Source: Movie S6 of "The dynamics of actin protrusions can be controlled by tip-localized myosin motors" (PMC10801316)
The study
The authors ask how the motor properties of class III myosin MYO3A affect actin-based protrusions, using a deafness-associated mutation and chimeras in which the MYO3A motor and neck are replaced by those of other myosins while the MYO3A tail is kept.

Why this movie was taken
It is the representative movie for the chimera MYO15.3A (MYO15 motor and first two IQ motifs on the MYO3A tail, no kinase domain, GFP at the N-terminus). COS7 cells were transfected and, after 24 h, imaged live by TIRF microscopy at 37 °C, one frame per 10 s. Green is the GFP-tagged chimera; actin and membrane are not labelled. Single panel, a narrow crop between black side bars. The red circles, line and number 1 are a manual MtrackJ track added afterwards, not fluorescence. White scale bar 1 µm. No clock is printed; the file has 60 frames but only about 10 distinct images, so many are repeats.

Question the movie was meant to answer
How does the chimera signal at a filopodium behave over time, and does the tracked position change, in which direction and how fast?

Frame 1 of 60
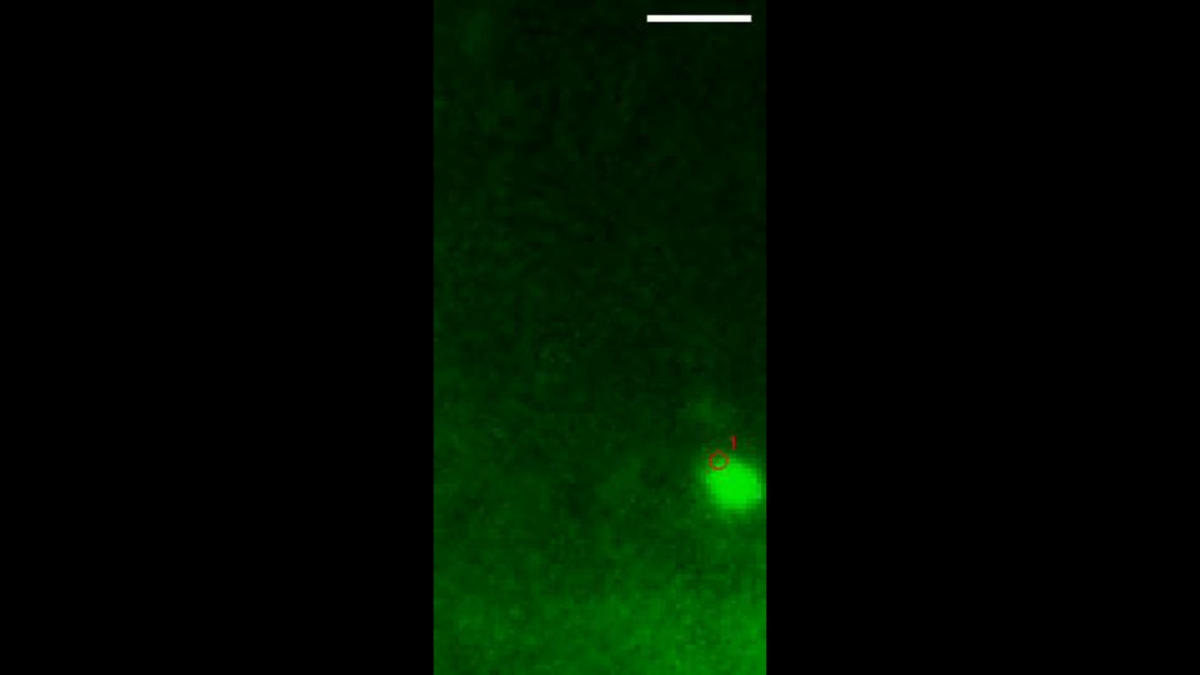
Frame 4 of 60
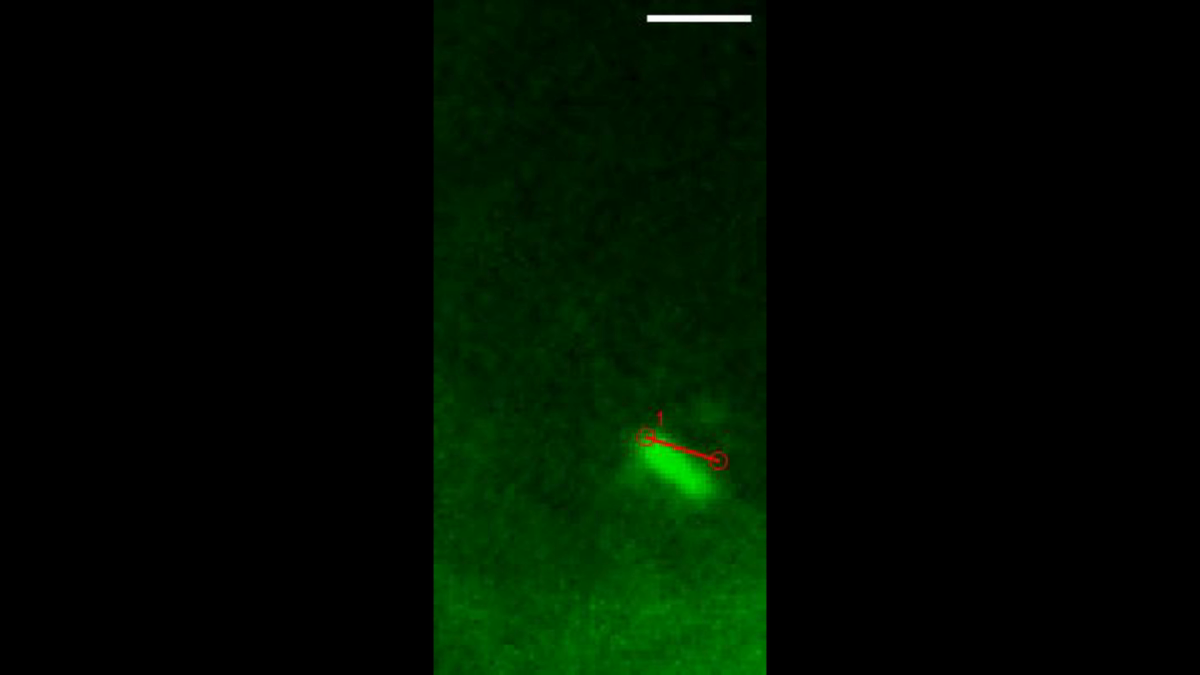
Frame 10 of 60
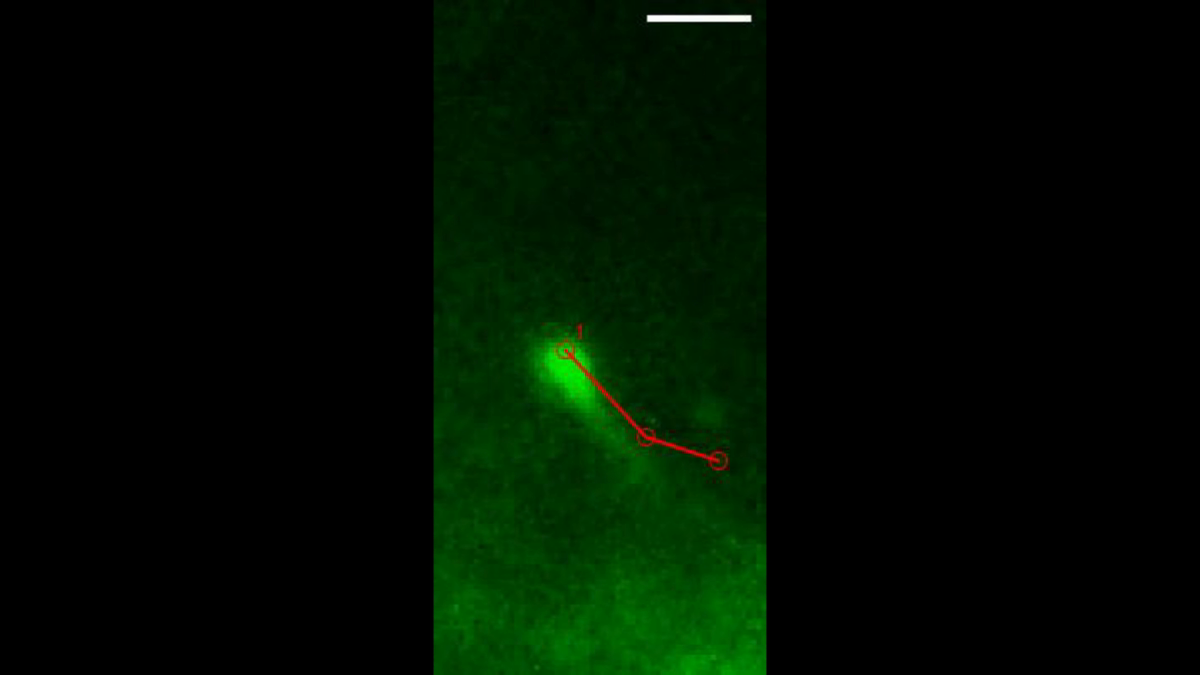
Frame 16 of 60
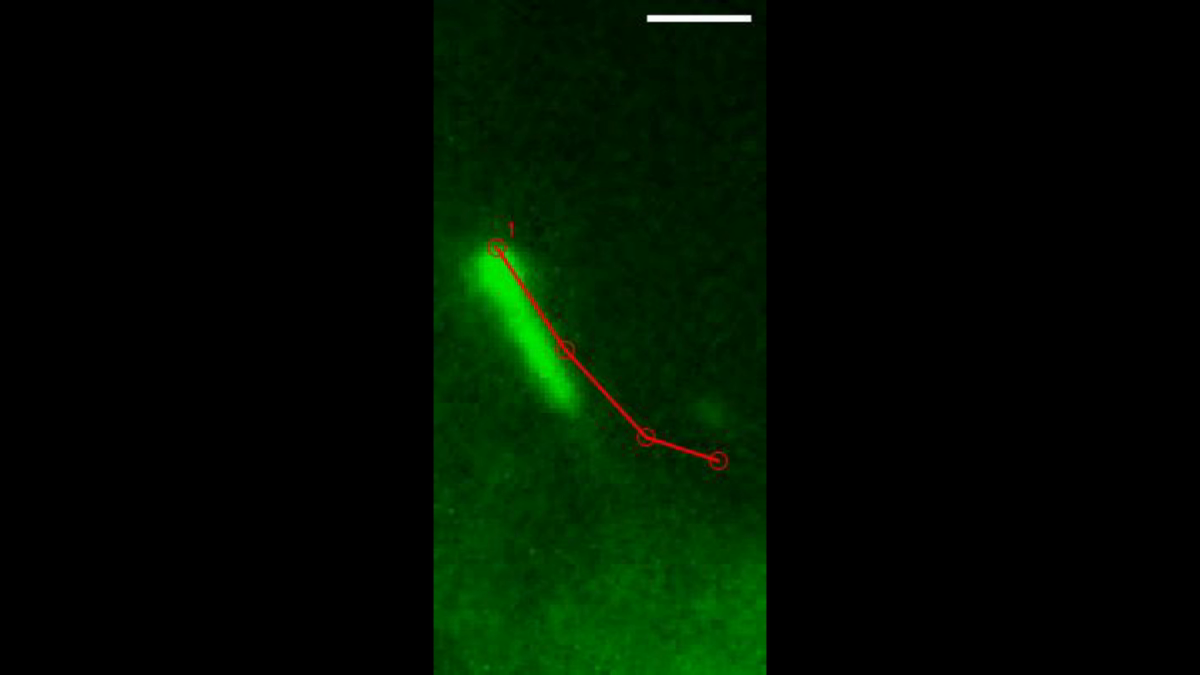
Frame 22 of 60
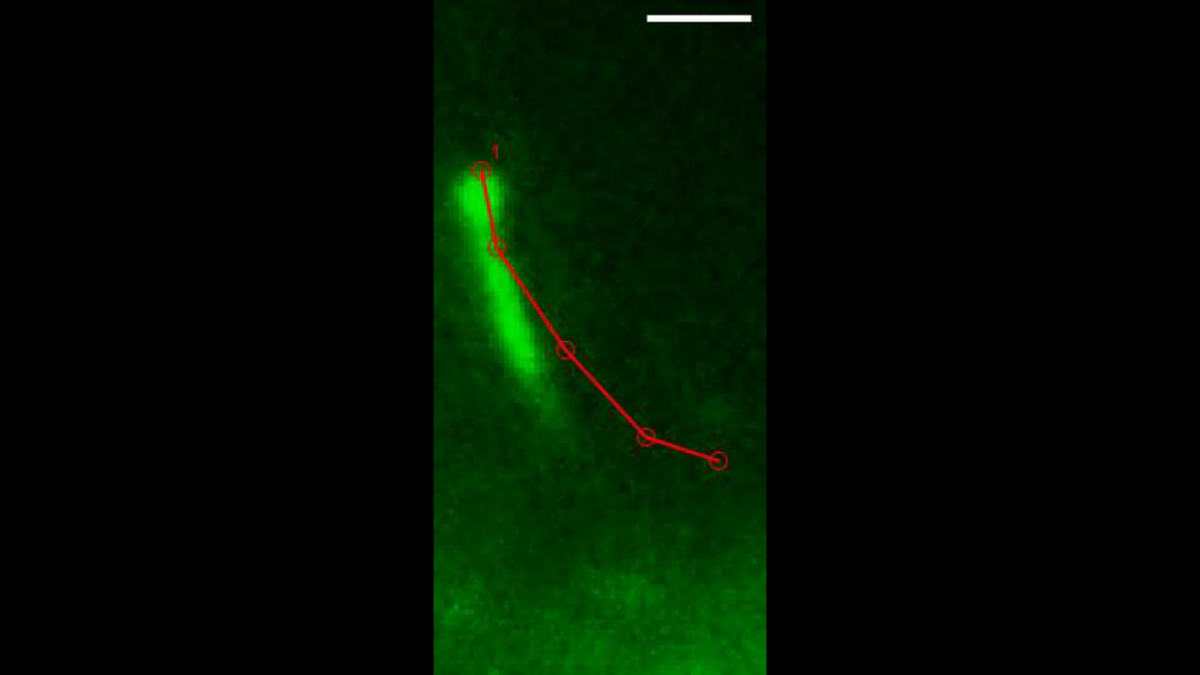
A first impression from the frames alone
Chimera layout follows growth state: round before, rod during outward travel, round again at stall and retraction. Seen: the pool is round in frame 1. It is elongated in every image of outward travel: about 0.8-0.9 µm in frames 4 and 10, then about 1.6-2 µm in frames 16, 22 and 28. It collapses to a compact tip spot in frame 34, when advance stops, and stays a spot through retraction (40-52). The long decoration lags the speed: it is longest at frame 22, after the fastest steps, and disappears about 10 s after growth nearly stops. Inference: the chimera may mark a zone of recently built bundle, for example young filaments or ones not yet coated by bundling proteins. The zone would then be a moving band whose length reflects the last 10-20 s of assembly. Alternatively, a burst of motor arrival may accompany each growth pulse. The notes treated patch-rod switches one by one and did not propose a shared rule. A lowered or lifted shaft in the TIRF field could imitate it, and frame 1 touches the field edge.

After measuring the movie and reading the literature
Motor coats growing protrusion, then fades to tip
In one cell protrusion a fluorescent motor protein covers about two micrometres of the shaft during fast growth and is left only at the tip once growth stops; one of three other movies tested shows a similar link to growth speed, one is unclear and one shows the opposite.

A filopodium carrying the MYO15.3A chimera grows for about 50 s and then draws back. The first reader saw the motor as a rod in growth and a spot otherwise, and suggested the rod marks recently built actin. No actin label, volume dye or passive control exists in these movies, so the cause cannot be tested here.

The shape change is seen, in one filopodium. Decorated length rises from 0.9 to 2.35 µm by frame 22, is 2.25 µm in frame 28, then falls to 0.76 and 0.19 µm as the tip begins to retract. It survives two thresholds, and the cell body is steady. Two parts of the description fail. Frame 1 is cut by the field edge. And the rod does not collapse into the tip: displayed signal drops about 20-fold by frame 40, tip included, and recovers about six-fold in retraction.

Does length follow growth? In S6 it follows the previous step (0.88-0.95), but this is one cycle. Among three other movies tested, MYO10.3A follows speed if gaps in the coat are allowed, best without lag (0.86-0.96), but not if the coat must be continuous. MYO5.3A depends on the threshold. H442N is mostly opposite, because its bright pool stays on the oldest, basal shaft. My earlier count of none was too strong. Wild type grows too slowly to test the idea.

A simpler sequence fits: a starting pool enters the protrusion, a tip spot moves ahead, and a second pool trails and fades. Separate tip and shaft pools are seen in S6 and MYO10.3A, and a basal pool with an advancing tip in H442N; not in wild type, and not clearly in MYO5.3A. Against it, the S6 signal more than doubles between frames 10 and 16, and the rear of the bright zone moves outward, as a moving band would.

Height in the TIRF field remains a serious rival. In S6 and MYO5.3A the tip dims at the turn to retraction and returns; in MYO5.3A a neighbouring filopodial spot stays bright, so the dimming is local. The dim S6 shaft is not darker then, which argues against lifting of the whole filopodium.

The paper reports motor gathering at the base and sometimes along the length, with 'no trend between constructs', but no time course (figures 17-19, 36, 39, 41, 42). The nearest work, on Myo10, has motor accumulating in growth and not in retraction, and new actin quickly occupied by motor.

Verdict: a real shape change in one filopodium, an unsettled rule, and most likely a new example of known base-to-tip motor behaviour.

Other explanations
1. TIRF height change: about 35% as a major contributor, 15% as the whole story (overlaps with the best explanation). For: the tip dims at the growth-to-retraction turn and returns in 2 of 5 movies: S6 (max 140 in frame 40) and MYO5.3A (peak 35 in frame 34, then 99-118). In MYO5.3A a neighbouring filopodial spot stays bright (226-253 in frames 28-52) and the cell body is flat (22-26), so the dimming is local to that filopodium. The authors note variable TIRF plane. Against: in S6 frame 40 the dim shaft (23-44) is not darker than in 46-52 beyond the tip (16-50); in MYO10.3A the shaft fades with the tip bright. Not excluded.
2. Moving band of young or uncoated actin (first reader): about 10%. For: S6 lag-1 0.88-0.95; MYO10.3A total decorated length, gaps allowed, follows speed at lag 0 0.86-0.96 and lag 1 0.62-0.84 (n=7 and 6). Against: MYO10.3A contiguous length gives lag-1 from 0.06 to -0.83, and its best lag is 0, not one image; MYO5.3A lag-1 ranges -0.43 to 0.45 by definition and threshold, and its coat is 0-1.2 µm in frame 34 after a 0.64 µm step, though that image is confounded by dimming; H442N lag-1 is -0.49 to -0.30 in most settings, 0.17 and 0.35 at the 40% threshold, and its brightest part is the oldest, basal shaft. In S6 frames 22 and 28 part of the newest shaft is dimmer than the pool behind it.
3. Burst of motor arrival with growth (about 15% as a component). For: signal doubling from 10 to 16. Against: tip signal also recovers in retraction.
4. Display clipping or edge cropping: affects frame 1 and rod intensities; the rod-to-spot change survives two thresholds.

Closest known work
Nearest: PMC11527427 (opened, passages): Myo10 in U2OS; a dense cluster starts the filopodium, Myo10 accumulates in extension and stops in retraction; tip puncta 0.25 to over 1.5 µm long; Myo10 along the shaft; argues that new actin is rapidly occupied by Myo10 before fascin binds, close to the young-bundle idea. Left as new: coat length rising and falling with growth in a MYO15-motor/MYO3A-tail chimera, n=1. 
PMC5651867 (opened, passages): Myo10 clumps at the base, then moves to the tip, which extends, slows, retracts. 
PMC10790087 (opened, passages): COS-7 Myo10 extension-retraction kymographs; no shaft-coat measure found. 
PMC5992146 (opened, passages): MYO3A L697W with espin-1, static tip-to-base 'comet tail'. 
PMC10801316 (source): base and shaft signal, no time course. 
PMC5077179 (opened, search words had no match). PMC5626553 (search hit, not opened).

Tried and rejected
Corrected: my first count, that the length-speed rule failed in all other movies, relied on contiguous length at fixed levels. With thresholds relative to each movie and gaps allowed, MYO10.3A does follow speed, so that claim is withdrawn. S6 in the same coarse metric still gives lag-1 0.88-0.91, so the metric can detect the effect. 
Whole-field focus loss: rejected for S6 and MYO5.3A. Full redistribution of the rod into the tip: not supported, since displayed signal falls about 20-fold and later recovers. A faint second spot as height reference: unusable. Rod-tip mass balance: limited by clipping. WT as a test: at about 10 nm/s the expected band is below resolution. Limits: hand-drawn midlines, 0.25 µm sampling, 6-9 points per movie; H442N midlines end at the bright base, so its length includes the base pool. Literature searches on coat versus growth state found no closer paper.

